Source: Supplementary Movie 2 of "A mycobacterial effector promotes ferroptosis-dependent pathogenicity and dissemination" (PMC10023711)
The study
The authors ask whether proteins secreted by Mycobacterium tuberculosis affect ferroptosis, an iron-dependent cell death driven by lipid peroxidation, in human host cells. One of these proteins is the tyrosine phosphatase PtpA.

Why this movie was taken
It is a live-cell viability test, without bacteria. The cells are U937 (human monocyte-like) stably expressing PtpA, treated with 2 µM RSL3, an inhibitor of the enzyme GPX4 used as a ferroptosis inducer. A companion movie films wild-type U937 cells under the same treatment. Single panel: a greyscale transmitted-light view of the cells overlaid with propidium iodide (PI, 5 µg/mL) in red; the authors use PI staining to mark dead cells. Leica SP8 confocal, 37 °C, 5% CO2. Stated interval 5 min over 6 h, but the file has 46 frames, fewer than that would give, so the exact time of each frame is uncertain; no clock is printed. Scale bar 25 µm.

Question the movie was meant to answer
How does the viability of PtpA-expressing cells behave over time under RSL3, judged by PI staining: does it change, and if so when and in which cells?

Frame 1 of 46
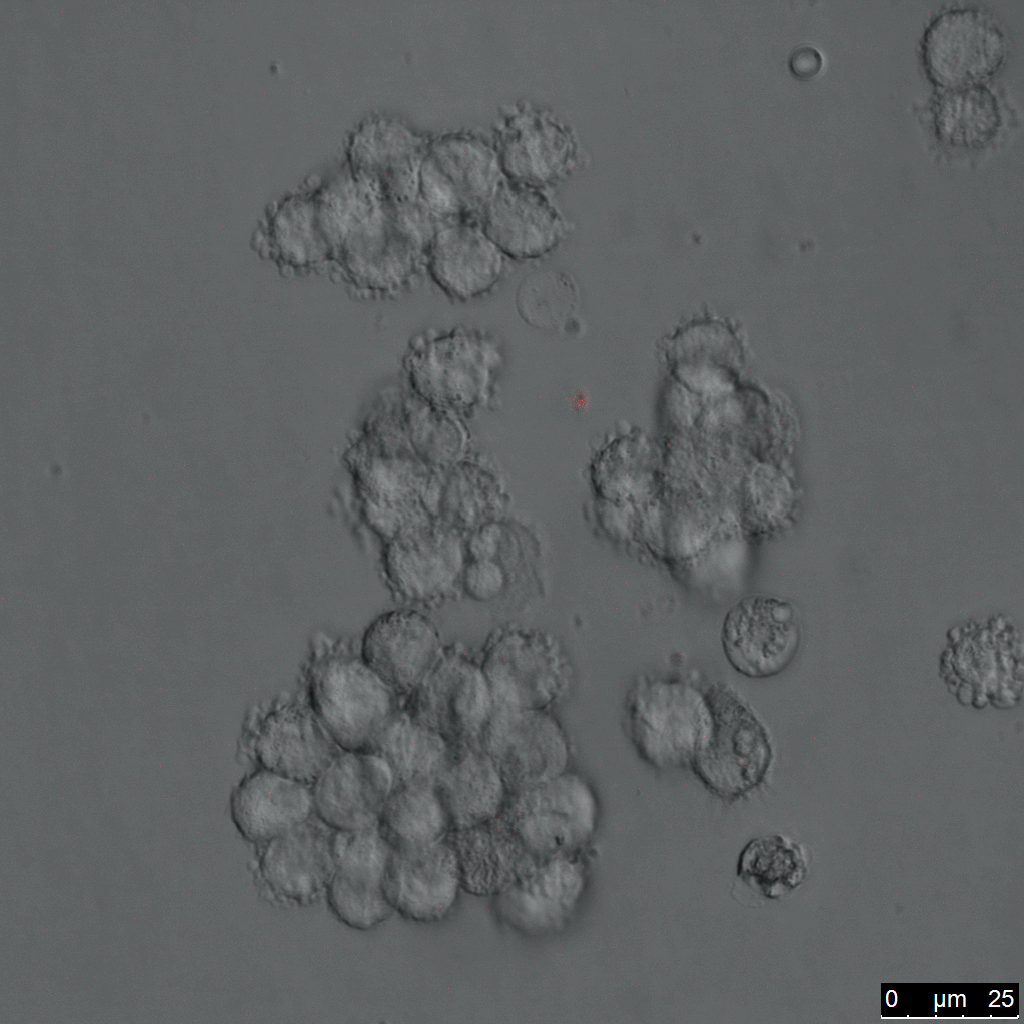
U937 cells are human monocyte-like cells that grow in suspension and readily clump. Like other cells, they depend on GPX4, which uses glutathione to reduce lipid hydroperoxides in their membranes to harmless alcohols. RSL3 blocks GPX4, so iron-driven peroxidation can spread through membrane phospholipids until the plasma membrane fails. PI cannot cross an intact membrane; once the membrane is breached, it enters and fluoresces on nucleic acids. It therefore reports the late, lytic step and does not by itself separate ferroptosis from other deaths. The experiment asks how cells also carrying the bacterial phosphatase PtpA, here without any bacteria, fare under this stress.

At the start, nearly all cells still hold their membrane barrier: the clusters of rounded cells, roughly 14 µm across, have no nuclear PI. Many carry knobbly surfaces, which could be the ruffles and projections usual for monocytic cells or early blebbing; one frame cannot decide. A few cells look unhealthy, including a shrunken, coarse-textured cell and a rounded, vacuolated one, yet both exclude PI. So does a pale, empty-looking ghost beside the upper cluster. It has evidently lost most of its contents, but one frame cannot tell whether it still keeps dye out or simply holds little nucleic acid to stain. The only PI is in two free specks, probably debris, and a dot beside a vacuole in one elongated cell, too small to be a stained nucleus.

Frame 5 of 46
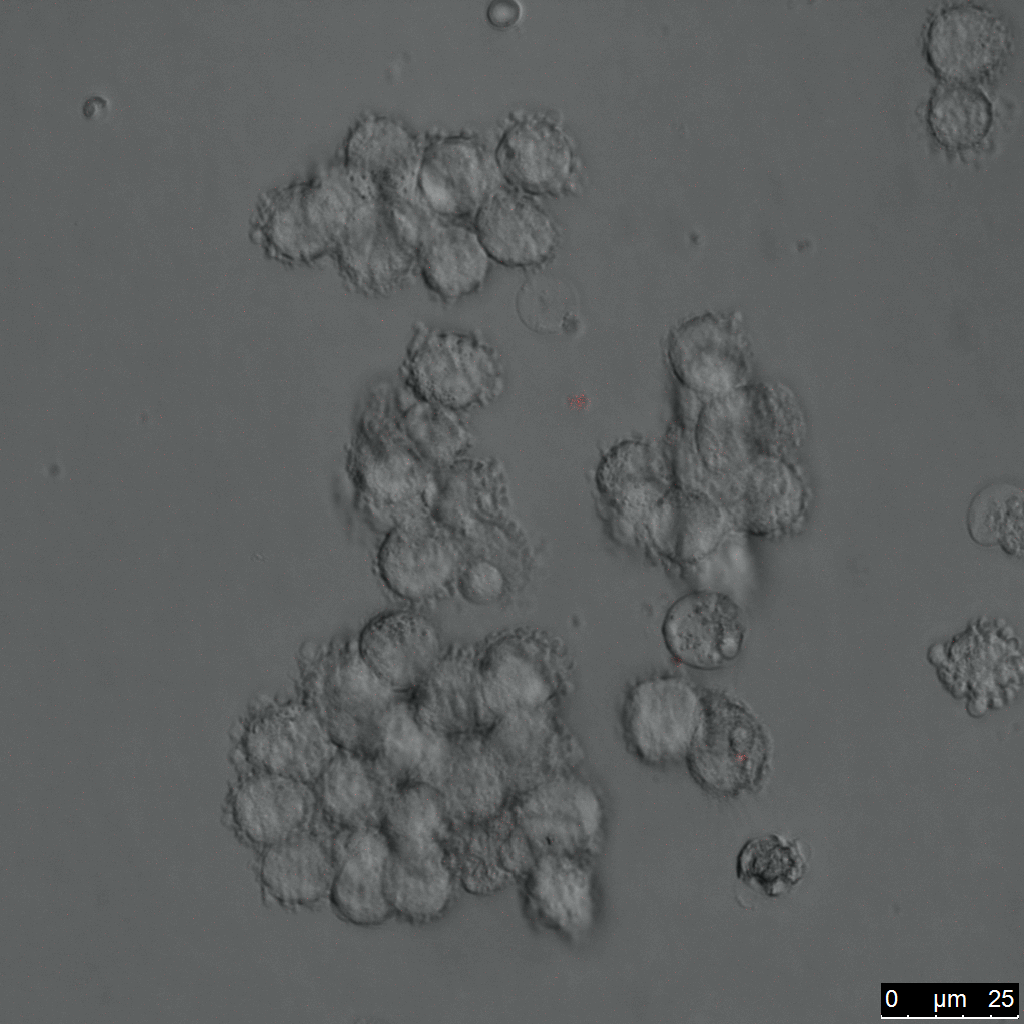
The PtpA-expressing cells are still holding their membrane barrier, as no nucleus takes up PI across these four intervals. That does not show they are unharmed. In other cells RSL3 disables GPX4 quickly, but lipid peroxides must then outrun remaining defences such as vitamin E and FSP1 before the membrane leaks, so a silent lag is expected.

The clustered cells stay active or at least mobile: they shift against one another, one at the lower edge of the largest cluster moves outward, and their surface knobs rearrange without giving way to general ballooning. Those knobs could still be normal ruffles or blebs. The smooth, vacuolated cell rolls and drifts up against the neighbouring cluster, probably carried passively, and comes to rest against one of the PI-stained specks; the shrunken cell barely changes, as an inert, already dying cell might. Neither has PI inside it, nor does a pale, swollen cell that has drifted into view. The dot in the elongated cell has not spread to its nucleus, so it is probably engulfed or attached debris.

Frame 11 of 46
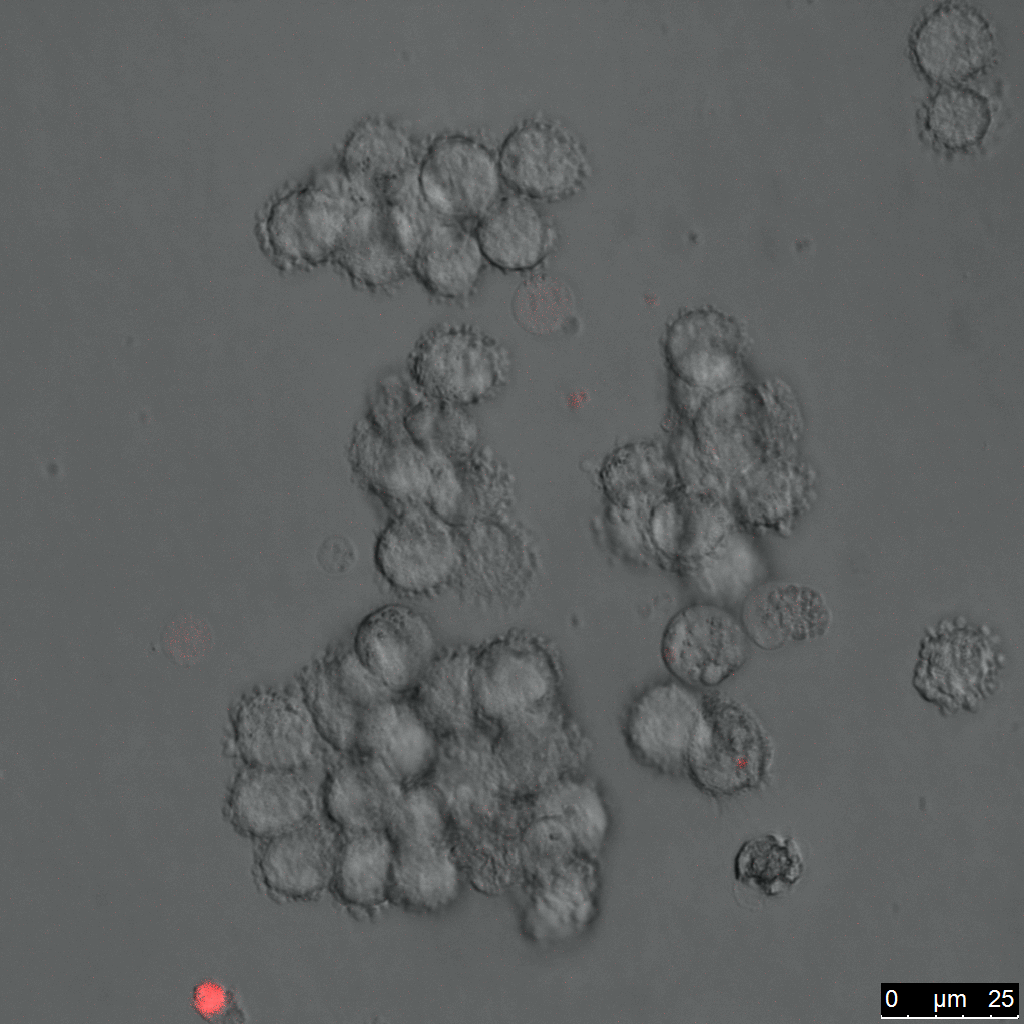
The clustered PtpA-expressing cells still keep PI out, so no intact cell followed here has yet become leaky. The one strongly PI-positive body, about 6 µm across with a fragment attached, was already stained when it drifted in along the lower edge. It is probably the condensed nucleus of a cell that died elsewhere, so it does not time a death here.

The ghost beside the upper cluster now admits PI: a faint, diffuse signal appears around frame 7 and rises steadily through frame 11, and another pale remnant that drifts in also carries some. The ghost therefore still holds accessible nucleic acid, and the steady rise suggests dye seeping slowly through a membrane that had kept it out. The pale, swollen cell, its granular contents gathered to one side of a clear balloon, has drifted up against the vacuolated one; neither shows nuclear PI.

A smooth sphere on the middle cluster vanishes, perhaps a bleb that retracted or detached, and a rounded outline appears on the largest cluster. Membrane stress is possible, but general ballooning has not begun.

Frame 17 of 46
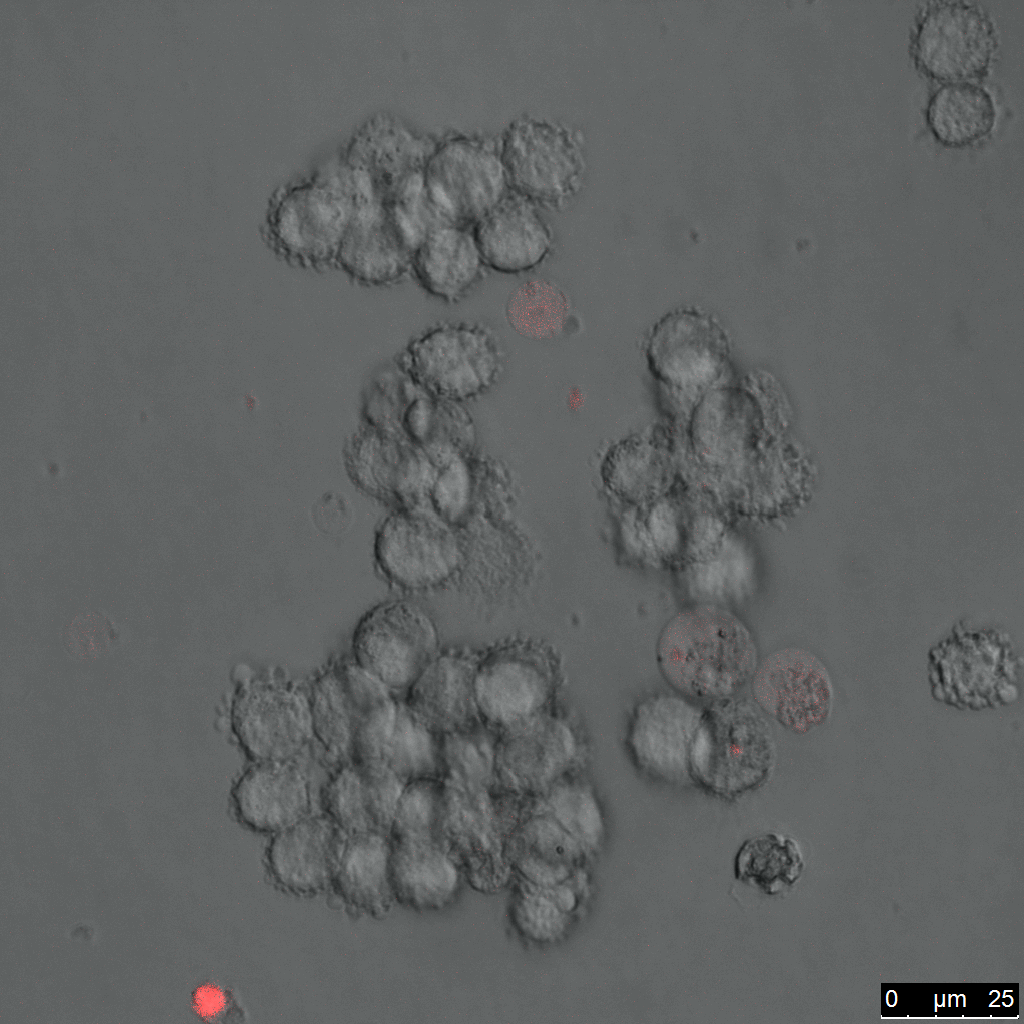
The first cell followed from an intact state now loses its membrane barrier, and it is one that looked unhealthy from the start. The vacuolated cell turns pale within one interval of frame 11, then swells from about 15 to 18 µm across while weak, diffuse PI builds inside it. Contrast loss with swelling suggests a leaky membrane admitting water and small solutes as cytoplasm escapes. In other cells, ferroptosis ends in such osmotic ballooning, but other lytic deaths do too.

The pale neighbour also gains PI, mostly in its granular mass, and the ghost brightens further. None shows a bright, compact nucleus, so PI entry may still be slow or little accessible nucleic acid may remain.

The clustered PtpA-expressing cells still exclude PI. A few show larger, smooth blebs, notably at the largest cluster's lower edge and on the isolated cell, probably reflecting local membrane–cortex weakening, though blebs can be reversible. The shrunken cell remains PI-negative.

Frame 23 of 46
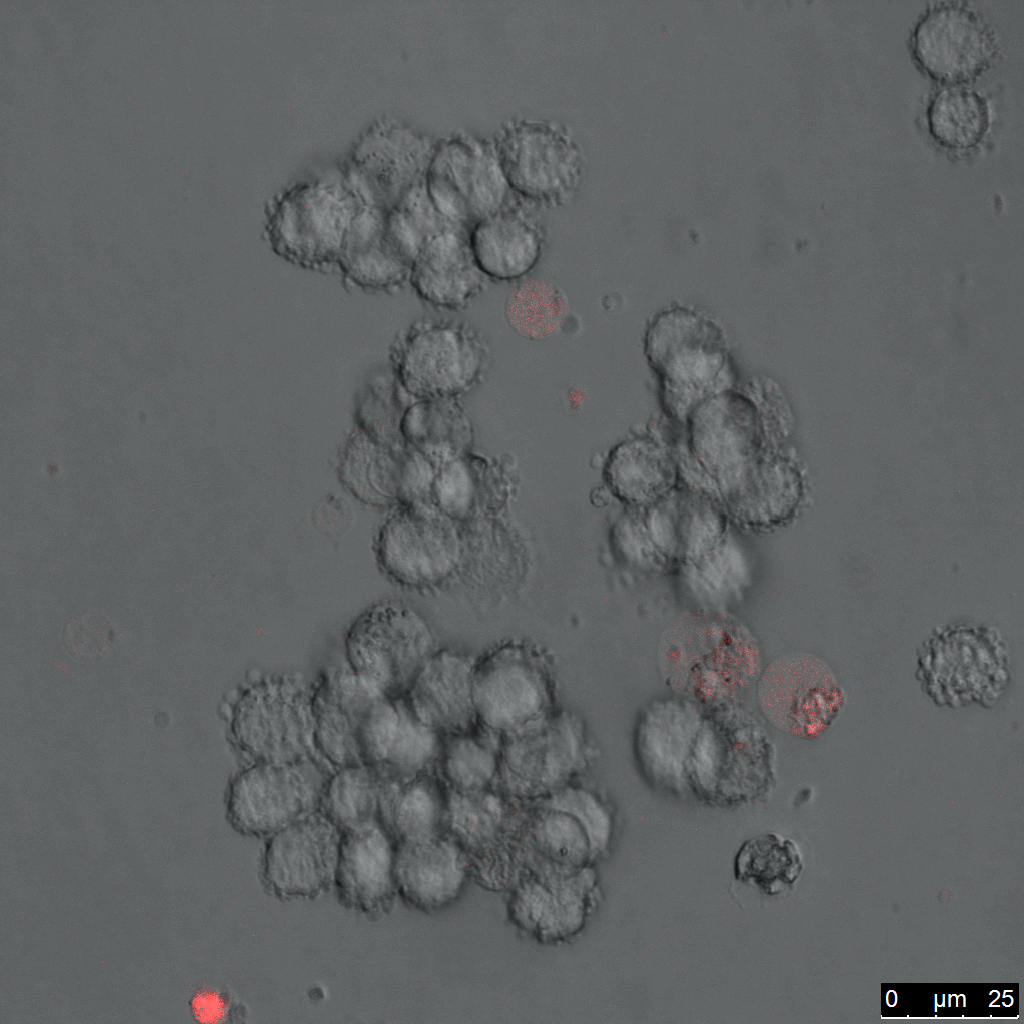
The two cells that had already lost their barrier are now coming apart inside, while the clustered PtpA-expressing cells still mostly hold theirs. From about frame 20, PI rises in the vacuolated cell's granular interior as its outline fades. In its pale neighbour, whose granular contents already lay to one side when it arrived, that mass packs tighter and stains more strongly, while the clear balloon keeps weak, diffuse PI; rolling also alters its apparent shape. Probably the cytoskeleton and organelles have collapsed away from a leaky membrane, with PI binding the remaining nucleic acid. The slow rise fits gradual entry or exposure of binding sites, but does not identify ferroptosis.

The large bleb at the largest cluster's lower edge is gone by frame 19, and the isolated cell's surface returns to smaller, more even knobs. These cells can evidently still reshape their surface, so such blebs were not a commitment to lysis. Two clustered cells become paler: one on the middle cluster's left side, which also smooths, and the granular cell at the top of the upper cluster, whose dark edge fades. This could be early content loss or a focus shift; neither has clear nuclear PI. The shrunken cell remains PI-negative.

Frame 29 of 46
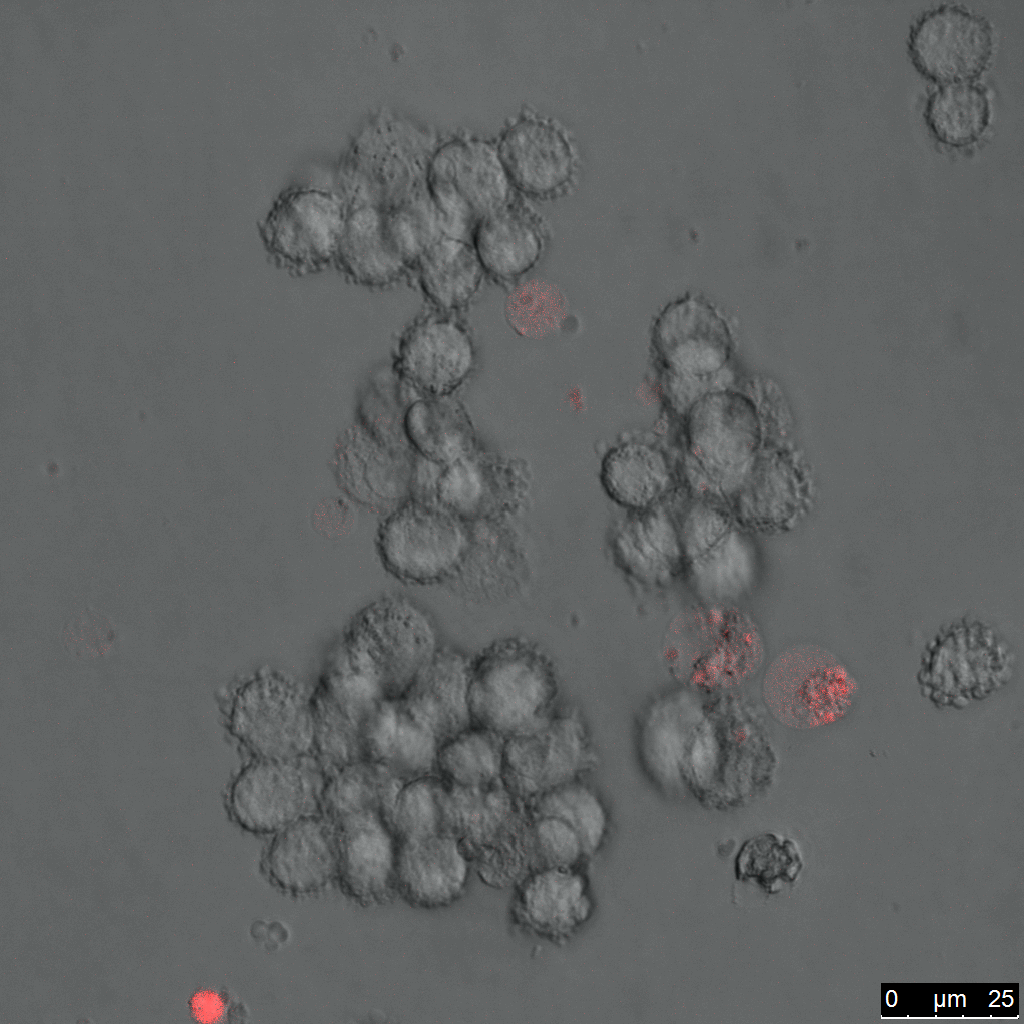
Membrane failure is still confined to a few cells and has not swept through the clusters. In the pale neighbour, PI keeps building in the granular mass, which becomes a rounder, more sharply stained body within the clear balloon. That body probably holds the collapsed nucleus and organelles, where the nucleic acid is concentrated, while the fluid around it holds little. The vacuolated cell gains brighter PI patches but no single compact nucleus, suggesting its nucleic acid is dispersed.

The pale cell on the middle cluster's left side now carries faint, scattered PI, while intact neighbours stay at background. This favours early leakage over the focus shift I had allowed for, although the signal is weak and could include attached debris. The upper cluster's granular cell also stays pale and broadens, from about 14 µm across at frame 11 to at least 15 µm, but without PI: it may be taking on water or flattening.

Most other clustered PtpA-expressing cells remain PI-negative and mobile: the middle cluster's top cell moves into contact with the upper cluster, and the largest cluster's lowest cell elongates around frame 27, then rounds up again, so shape change alone does not signal lysis. The shrunken cell still excludes PI.

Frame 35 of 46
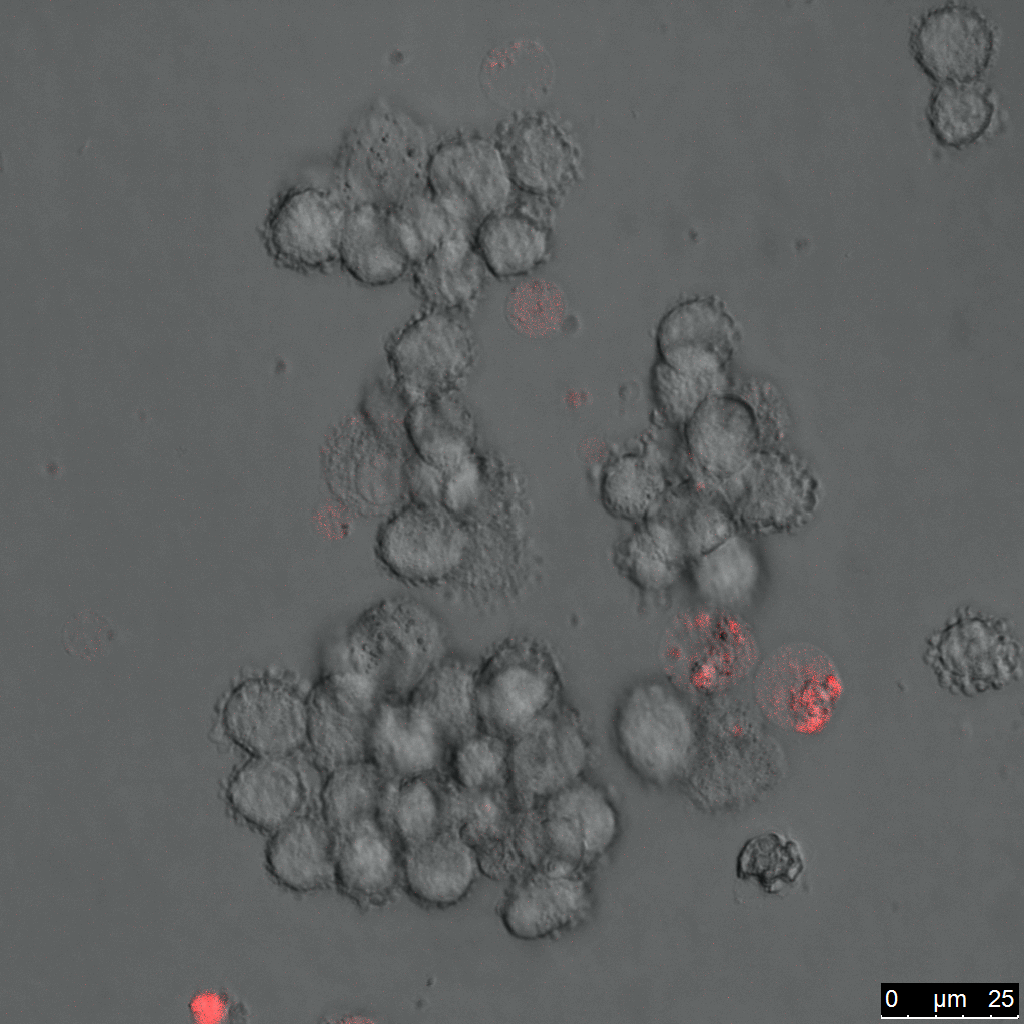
Lysis still advances one cell at a time rather than sweeping through the clusters. The pale neighbour and the vacuolated cell add PI in coarse patches around their collapsed contents while the surrounding balloons stay weakly stained, so dye is probably still reaching nucleic acid trapped in the debris.

A new candidate for injury is the cell below the vacuolated one that carries a small PI dot. From about frame 33 its sharp border fades and its body becomes pale and finely granular, as its smooth partner separates from it. That could be content loss before dye entry, but flattening or a focus shift would look similar; its PI dot has not spread. The pale cell on the middle cluster's left side grows broader and shows a rounded inner outline with faint PI, strengthening the case for slow leakage. The upper cluster's granular cell is likewise broad and pale, with its dark granules spread apart, but excludes PI.

At the field's lower edge, a rounded body only partly in view begins to show faint PI from about frame 34; it may be another cell losing its barrier. The ghost above the upper cluster drifted in already leaky, so it dates no death here. Most PtpA-expressing cells, including the shrunken one, still exclude PI, and the largest cluster's lowest cell keeps changing shape.

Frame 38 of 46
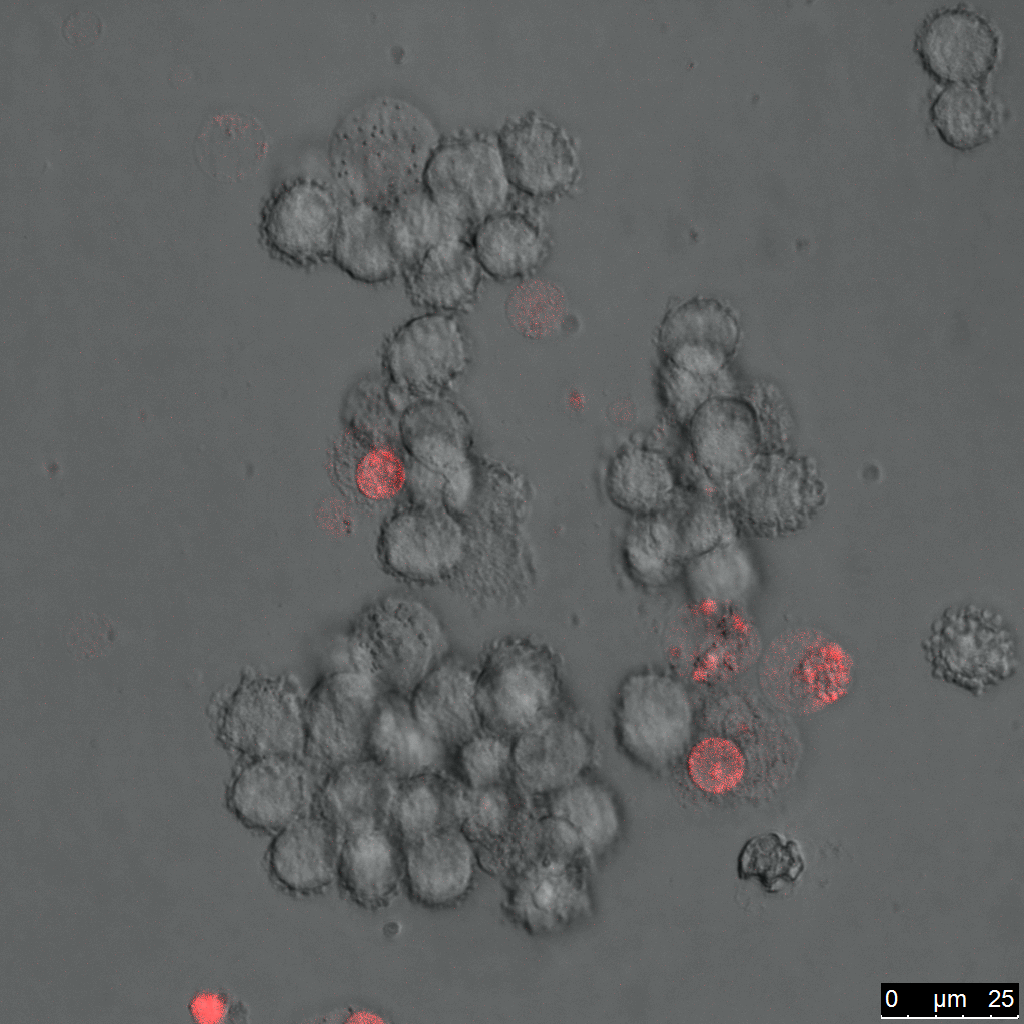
Two more PtpA-expressing cells lose their barrier decisively, and these die with whole nuclei in place. In the pale cell on the middle cluster's left side, the nucleus takes up faint PI at frame 36 and is strongly stained by frame 38. The cell below the vacuolated one swells and smooths its lower rim at frame 36, then its nucleus stains at 37 and brightens at 38. Its paling was therefore injury, not just the flattening or focus shift I had allowed for, and its original PI dot remains separate. The body cut off by the lower edge brightens over the same frames as more of it comes into view, so it is probably a third cell lysing at this time.

Both fully visible nuclei stay round, about 9 and 10.5 µm across, with no fragmentation. That fits lytic death, including ferroptosis, better than classical apoptosis, but is not specific. Paling preceded nuclear PI in both cells, so small solutes and water probably cross before much dye does.

The upper cluster's granular cell, already pale and broad, loses its peaked outline between frames 37 and 38 and rounds into a smooth balloon about 20 µm across, with only faint PI; it may follow. Most neighbours, and the shrunken cell, still exclude PI.

